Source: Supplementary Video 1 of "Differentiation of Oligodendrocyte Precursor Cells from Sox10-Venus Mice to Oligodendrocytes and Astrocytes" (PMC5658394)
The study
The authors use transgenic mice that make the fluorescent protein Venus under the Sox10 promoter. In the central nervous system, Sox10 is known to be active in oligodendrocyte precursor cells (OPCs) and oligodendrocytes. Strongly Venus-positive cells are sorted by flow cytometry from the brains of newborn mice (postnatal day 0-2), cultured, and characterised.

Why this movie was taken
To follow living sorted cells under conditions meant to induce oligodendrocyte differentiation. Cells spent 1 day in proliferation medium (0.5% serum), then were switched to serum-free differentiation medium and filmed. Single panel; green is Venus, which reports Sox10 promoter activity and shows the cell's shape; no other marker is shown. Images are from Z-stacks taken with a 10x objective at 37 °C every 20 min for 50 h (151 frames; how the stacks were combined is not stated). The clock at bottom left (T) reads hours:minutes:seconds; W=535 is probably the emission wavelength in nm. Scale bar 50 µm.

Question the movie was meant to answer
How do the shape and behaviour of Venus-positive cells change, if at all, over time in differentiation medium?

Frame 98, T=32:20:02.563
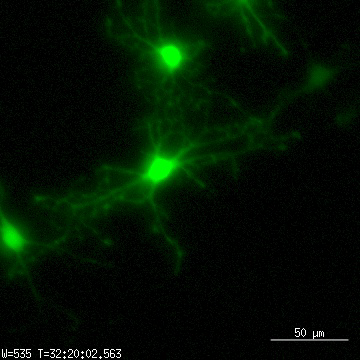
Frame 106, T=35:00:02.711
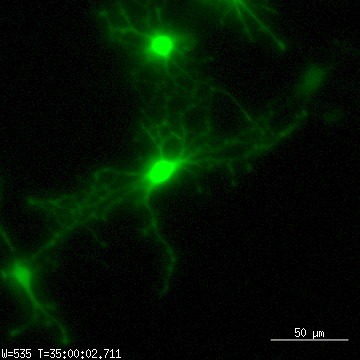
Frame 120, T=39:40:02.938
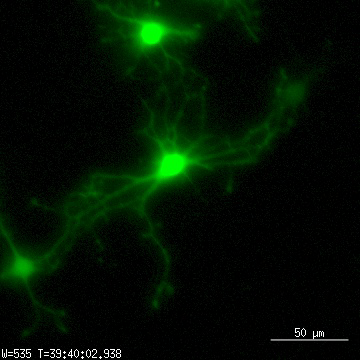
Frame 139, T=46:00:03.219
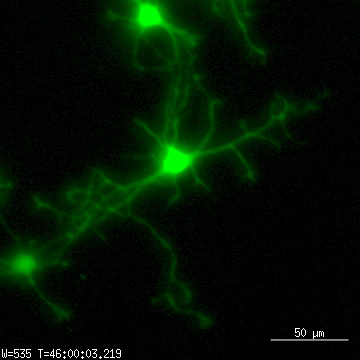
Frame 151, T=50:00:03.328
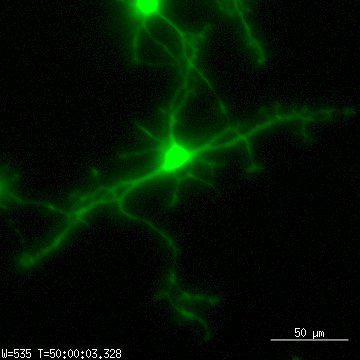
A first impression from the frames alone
Branch points slide outward as neighbouring processes merge, zipper-like, into shared shafts. Frames show the junction of the downward process with the trunk at roughly 28 µm from the soma at frame 112 and about 50 µm by frame 151. Only part of this comes from soma movement, since the junction itself shifts about 15 µm. Two parallel strands toward the middle cell, separate at the soma in frames 138-146, share one base at frame 151. A side branch that left near the soma at frame 138 runs beside the longest arm and meets it by frames 146-151. Zippering of axons is known in other cultures. Inference: one oligodendrocyte-lineage cell may reshape its arbor by adhesion between its own branches, turning meshes into trunks without new growth. This would be the opposite of self-avoidance. The notes treat the shafts separately and do not link the sliding junctions.

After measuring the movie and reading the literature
One glial cell's branches gather into shafts
In one oligodendrocyte-lineage cell filmed in a dish, several thin branches drew together late in the film and one fork moved outward over the dish, which resembles the zippering known for axons, although whether the branches stuck to each other or were pulled together was not tested.

What cannot be settled comes first. One colour fills all the cells, the raw stacks are not available, and nothing was blocked or cut. Adhesion, tension and which cell owns each strand are therefore untested, and everything below concerns one cell.

The fork shift is real. From frame 112 to 151 the fork of the downward process goes from about 28 to 49 µm from the soma. About 14 µm of this is movement over the dish, opposite to the soma's own movement. The same process further out hardly shifts, so the stage did not drift. The gap to the neighbouring strand closes later at larger distances, as a zipper would, but a small triangle is still open at the end.

The two northern strands are separate until frame 146 and single near the soma from frame 147. They pinch part-way and then close toward the soma. The merged shaft carries about both strands' signal, after allowing for a control shaft. The eastern side branch only touches the long arm and leaves a loop. The western mesh and the inner eastern fan narrow while keeping roughly their signal.

Several results go against a simple zipper. The outer eastern fan lost 21-30% of its signal and the south-western sector 30-40%, so some strands were probably withdrawn. Strand number fell only in the outer rings and hardly changed nearer the soma. The downward process kept growing and branching, so 'without new growth' is wrong. Two neighbouring cells disappear near the times of eastern and western narrowing, so released tension may contribute.

Video 2 gives no clear repeat in four cells. Two gain strands and two lose them; one of the latter makes a fork because its soma moves away. The paper's fixed cells after three days are mostly radial, so this is not the usual end state.

The paper describes general remodelling, and its Fig. 5a shows the cell before and after without comment. Zippering of axons by tension and adhesion is well established. I found no report of it in oligodendrocyte-lineage cells in the searches made. I keep the observation, narrow the interpretation to sideways gathering of some branches in one cell, and call it a new case of a known kind. Two-colour neighbours, a membrane label and cutting single strands would decide.

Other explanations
(a) Soma moves away and leaves forks behind. For: soma moves, and one Video 2 cell shows just this. Against: this fork moves 14 µm over the dish. Sole cause about 10%, contributor likely.
(b) Some strands simply withdrawn. For: outer east 0.70-0.79, south-west -30 to -40%. Against: north, west and inner east sums kept. Sole cause about 15%, contributor likely.
(c) Loss of a touched neighbour releases tension. For: the dim east cell vanishes at f127-128 and the lower-left cell, rounded from about f143, at f147-148, near the times of east and west narrowing. Against: narrowing at column 250 starts about f112-126, before the east cell vanishes, and the fork had been converging since before f100. Main driver about 25%; only two losses, timing alone.
(d) The strand running west from the fork pulls the process base along. About 25%; can act with bundling.
(e) Overlap in the projection or focus change: cannot be excluded without the stacks; about 10%.
(f) Stage drift: under 3%.

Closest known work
Nearest: PMC5478281 (opened), axon shafts zipper and unzipper through tension and adhesion, vertex speed 0.3-2 µm/min, loops collapse. Same: moving vertex, strands joining, triangular loops. Differs: axons, with forces tested; the fork here is over tenfold slower (about 1-1.6 µm/h on average). Left as new: only the cell type, in one cell, without a tested force.
PMC12578326 (opened): parallel sister and non-sister dendrites in fixed cultured neurons, with branch-to-branch adhesion marked, not in astrocytes; no moving forks.
PMC3267745 (opened in passages): live oligodendrocyte-lineage processes extend, retract and form motile networks on axons; no gathering of own branches in those passages.
PMC3676349 (keyword search only): process retraction and regrowth; no hit on fusion or bundling.
PMC4699001, PMC4548410, PMC4169376, PMC10925414: abstracts only (axon zippering; self-avoidance and self-recognition). Ten searches of titles and abstracts found no report in oligodendrocyte-lineage cells; weak evidence of absence.

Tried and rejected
Drift: rejected. Fork fixed with only the soma moving: rejected here, accepted for one Video 2 cell. 'Mesh becomes trunks' for the whole arbor: narrowed, because strand number fell only at outer rings. 'Without new growth': rejected, the downward process lengthens and branches meanwhile. Summed signal kept everywhere: rejected, it fell at the outer east fan and in the south-west sector. Row tracking at rows 207, 212 jumped between strands and is not used; wide two-peak fits were unstable and were replaced by constrained fits; single-peak control-shaft area varied more than twofold, so the profile-sum control of a check is used.

